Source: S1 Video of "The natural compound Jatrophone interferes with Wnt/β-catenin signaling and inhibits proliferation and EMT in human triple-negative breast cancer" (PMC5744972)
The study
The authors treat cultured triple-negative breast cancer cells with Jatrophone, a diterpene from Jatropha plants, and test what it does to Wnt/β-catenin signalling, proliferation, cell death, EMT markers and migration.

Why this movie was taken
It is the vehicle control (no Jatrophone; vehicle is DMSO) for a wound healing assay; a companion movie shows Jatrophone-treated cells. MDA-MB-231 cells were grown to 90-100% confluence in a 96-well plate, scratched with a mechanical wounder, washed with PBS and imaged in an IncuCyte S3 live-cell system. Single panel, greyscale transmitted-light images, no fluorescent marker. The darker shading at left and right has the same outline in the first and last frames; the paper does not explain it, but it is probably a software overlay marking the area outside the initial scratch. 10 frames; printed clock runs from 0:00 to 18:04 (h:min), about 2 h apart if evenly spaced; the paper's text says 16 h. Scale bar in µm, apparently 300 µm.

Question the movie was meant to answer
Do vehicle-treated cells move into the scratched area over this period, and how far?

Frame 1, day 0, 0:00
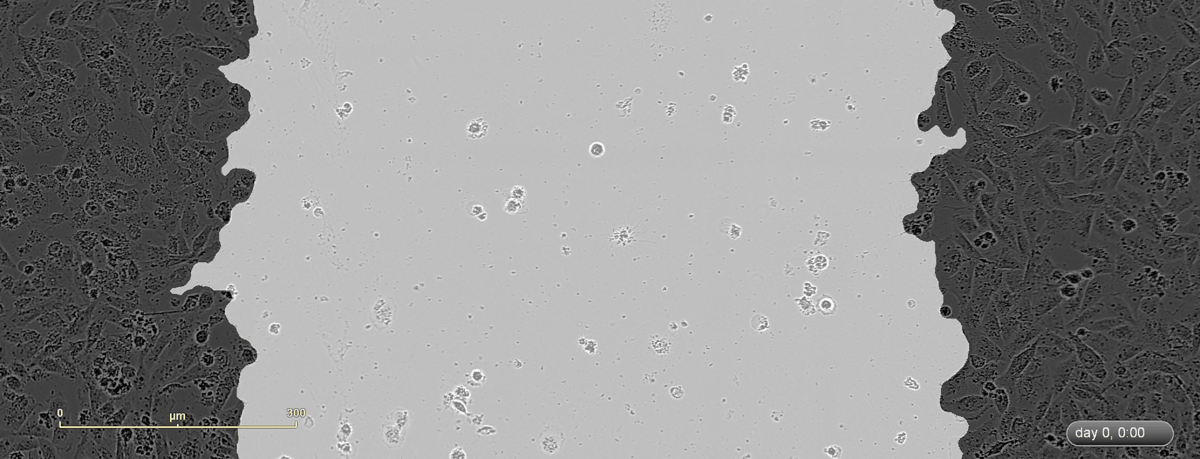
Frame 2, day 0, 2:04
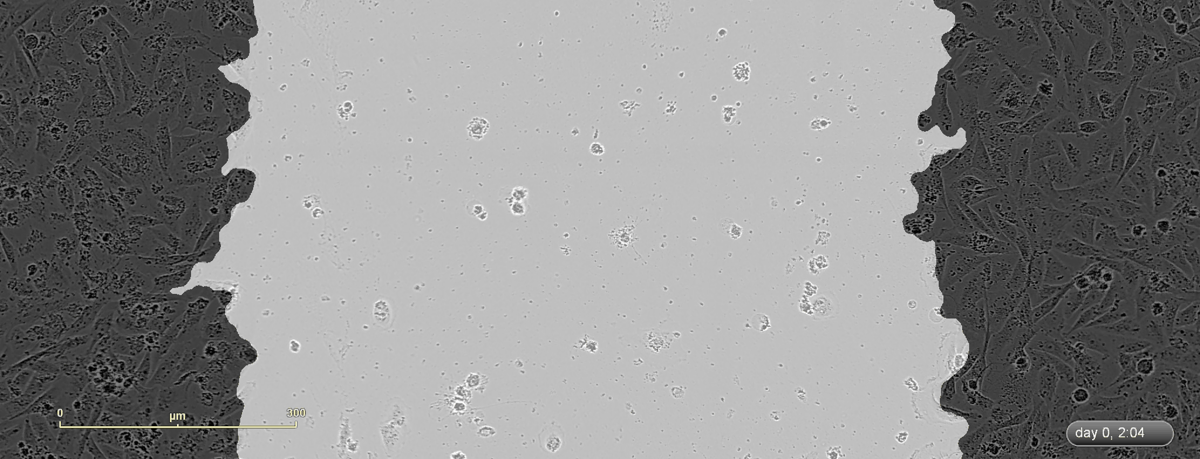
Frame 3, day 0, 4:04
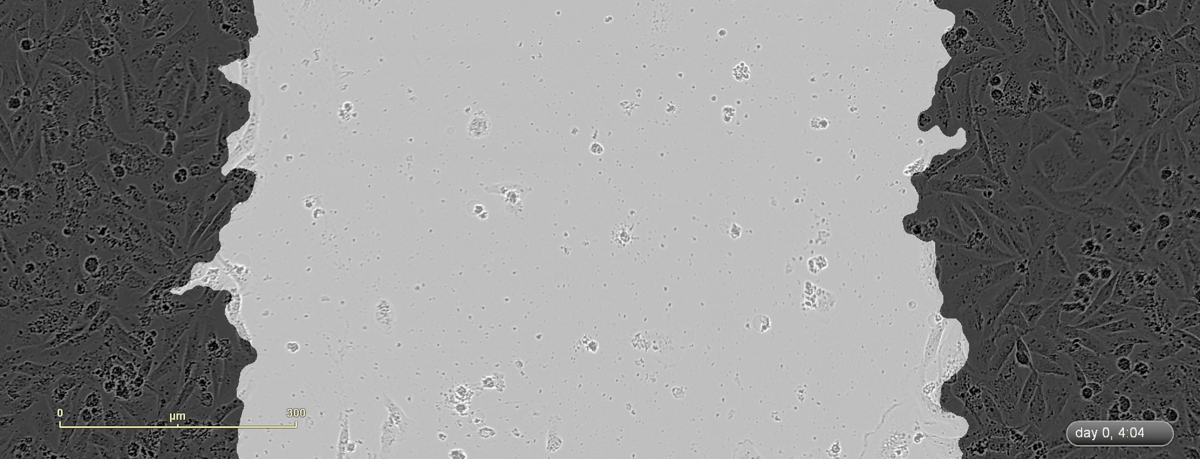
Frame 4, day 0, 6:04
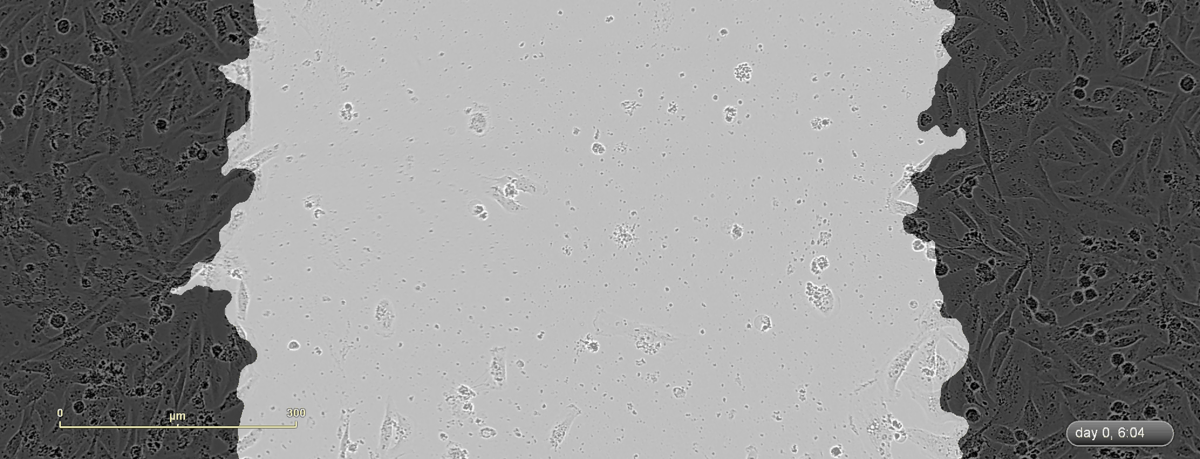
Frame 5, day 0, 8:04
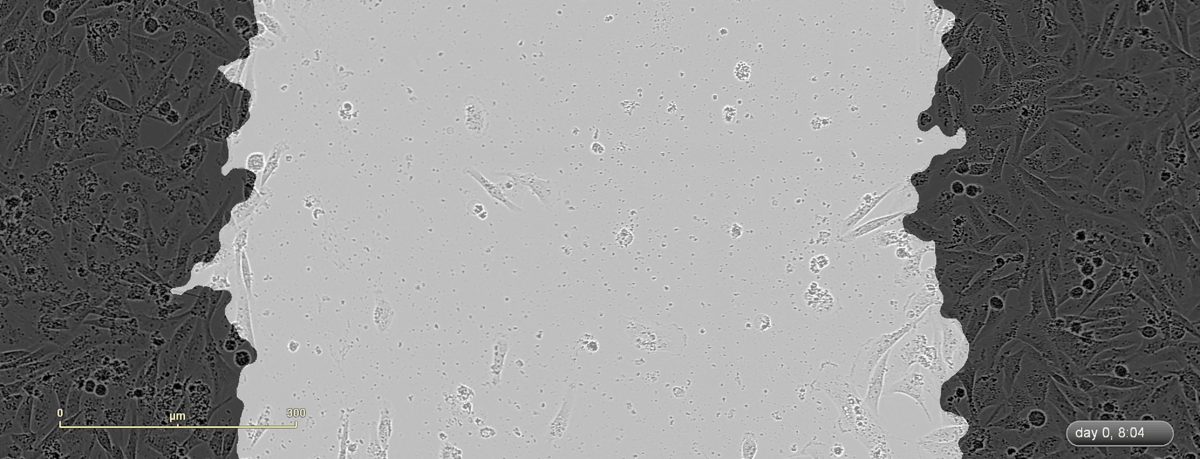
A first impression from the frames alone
Cells left in the scratch recover over hours, spread and migrate, so the gap is repopulated from inside as well as from the banks. Seen: bodies that are round or granular at 0:00 flatten by 4:04-6:04 and are spindles that change position by 8:04-12:04. Some lie hundreds of micrometres from either bank. The central clump resolves into separate spindles and, by 10:04, three cells. Established: trypsin-free mechanical removal can leave viable attached cells, and MDA-MB-231 cells migrate without neighbours. Inference: cell cover or cell counts in the gap mix survivor respreading with bank migration. A drug that only blocked respreading would then look anti-migratory. In the treated companion, as recorded in the earlier summary, most such bodies stay round, so this could matter for the study's comparison.

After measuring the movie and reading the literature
Cells stranded in a scratch spread and crawl
In one untreated scratch-test well, about 12 of some 27 bodies left inside the cleared strip flatten over 18 hours and some crawl, so the middle of the gap is refilled by leftovers, but most new cover comes from the edges and the drug contrast remains without them.

Limits first: this is one vehicle well and one treated well, followed by eye at 2 h steps, with no nuclear label or viability dye. Cell state before frame 1 cannot be tested. The test of whether survivors explain the drug contrast came out against that idea.

A scratch assay assumes an empty strip. Here about 27 cell-sized bodies lie in the gap at 0:00. About 12 spread; about 15 stay round or granular, which argues against focus as the cause. Field drift is at most about 2 px.

The central clump is clearest: two round bodies until 2:04, lamellae at 4:04, two spindles at 8:04, three cells at 10:04. The third is probably a cell hidden under the pair. Several other survivors were already partly spread in frame 1, so the first reader's 'round then flatten' holds only for some. At 18:04, 9 of 10 spread cells in the central ~420 µm trace to a frame-1 body; one came from below the field.

Spreading is firmer than migration. Of nine survivors measured, five moved 65 µm or more (four with secure identity), two moved 34-40 µm, and two moved under 20 µm.

Survivors make up roughly 21-31% of cell cover at 8 h and 12-19% at 18 h. Replacing them with speck background lowers the rise in gap texture from 4.96 to 4.53 at 18 h, against 1.75 in the treated well, so the vehicle/treated ratio goes from 2.8 to 2.6 (2.6 to 2.2 at 8 h). Edge migration dominates.

In the treated well the near-bank zone fills little (texture rise 2.60 against 10.60), and bank cells round up: detected round bodies go from 32 to 148, control 14-22. One treated gap cell flattens, then rounds again. General rounding fits both compartments; its cause is untested. It sits uneasily with the paper's 'non-cytotoxic time point', though rounding is not proof of death.

The passages read do not mention gap survivors; Fig 6B plots Relative Wound Density, which as described does not exclude them. The nearest paper opened treats debris and crawling cells as segmentation artefacts; detached MDA-MB-231 cells are known to reattach. What is left as new is a rough survivor share in one well: a real, ordinary imperfection of scratching, worth a caution.

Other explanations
1. Gap cells came from the banks: excluded for the 9 of 10 central cells traced to frame 1. Under 3%.
2. Landed after 0:00: a body is already there in frame 1 for those cells; under 5%. Landing before 0:00 stays open.
3. Entered from outside the cropped field: true for 1 of 10 central cells, and perhaps another at the bottom edge.
4. Focus change or debris: specks increase, but about 15 of 27 bodies stay round in the same frames. Under 2%.
5. Third central cell is a daughter: about 20%; none seen dividing.
6. Survivor respreading dominates the drug difference: the removal test speaks against it. About 3%.

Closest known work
Nearest opened: PMC7991799 (passages). A wound-segmentation pipeline in which about 5% of images failed, usually with artefacts such as floating debris and crawling cells. Same: objects in the gap disturb scratch readout. Differs: no survivor tracking or share of cover in the passages read. Left as new: only a rough survivor share in one vehicle well.
PMC5431940 (opened): floating MDA-MB-231 cells detached by metformin plus 2-DG are viable, reattach and proliferate when reseeded. Same line, different cause and setting.
PMC6718675 (opened): a scratch method designed to leave little debris in the gap; no respreading in the passages read.
PMC10464081 (opened): debris on the pin may alter scratch width.
PMC6305394 and PMC10514857 (opened): washing to remove debris. PMC521074 (opened): no match for the words searched.
PMC10463460 (search result only): Jatrophone cytotoxic in resistant breast cancer cells.
Searches cover titles and abstracts of open papers only, so absence is weak evidence.

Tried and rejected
Automatic local-SD cover mask: rejected because it merged specks into cell cover in both wells (a check overlay). Central texture (beyond 150 µm) as a measure of survivors: rejected, since it rises 3.21 in vehicle but also 1.57 in the treated well, where no spread cells were seen, and still rises 2.62 in vehicle with survivors replaced; specks, focus and bank cells that have advanced contribute. Speck density rises in both wells (10.1 to 11.8 with a peak of 15.8; 7.4 to 15.5). Respreading as the main cause of the drug difference: rejected by the removal test. Migration of all survivors: rejected, as 2 of 9 moved under 20 µm.

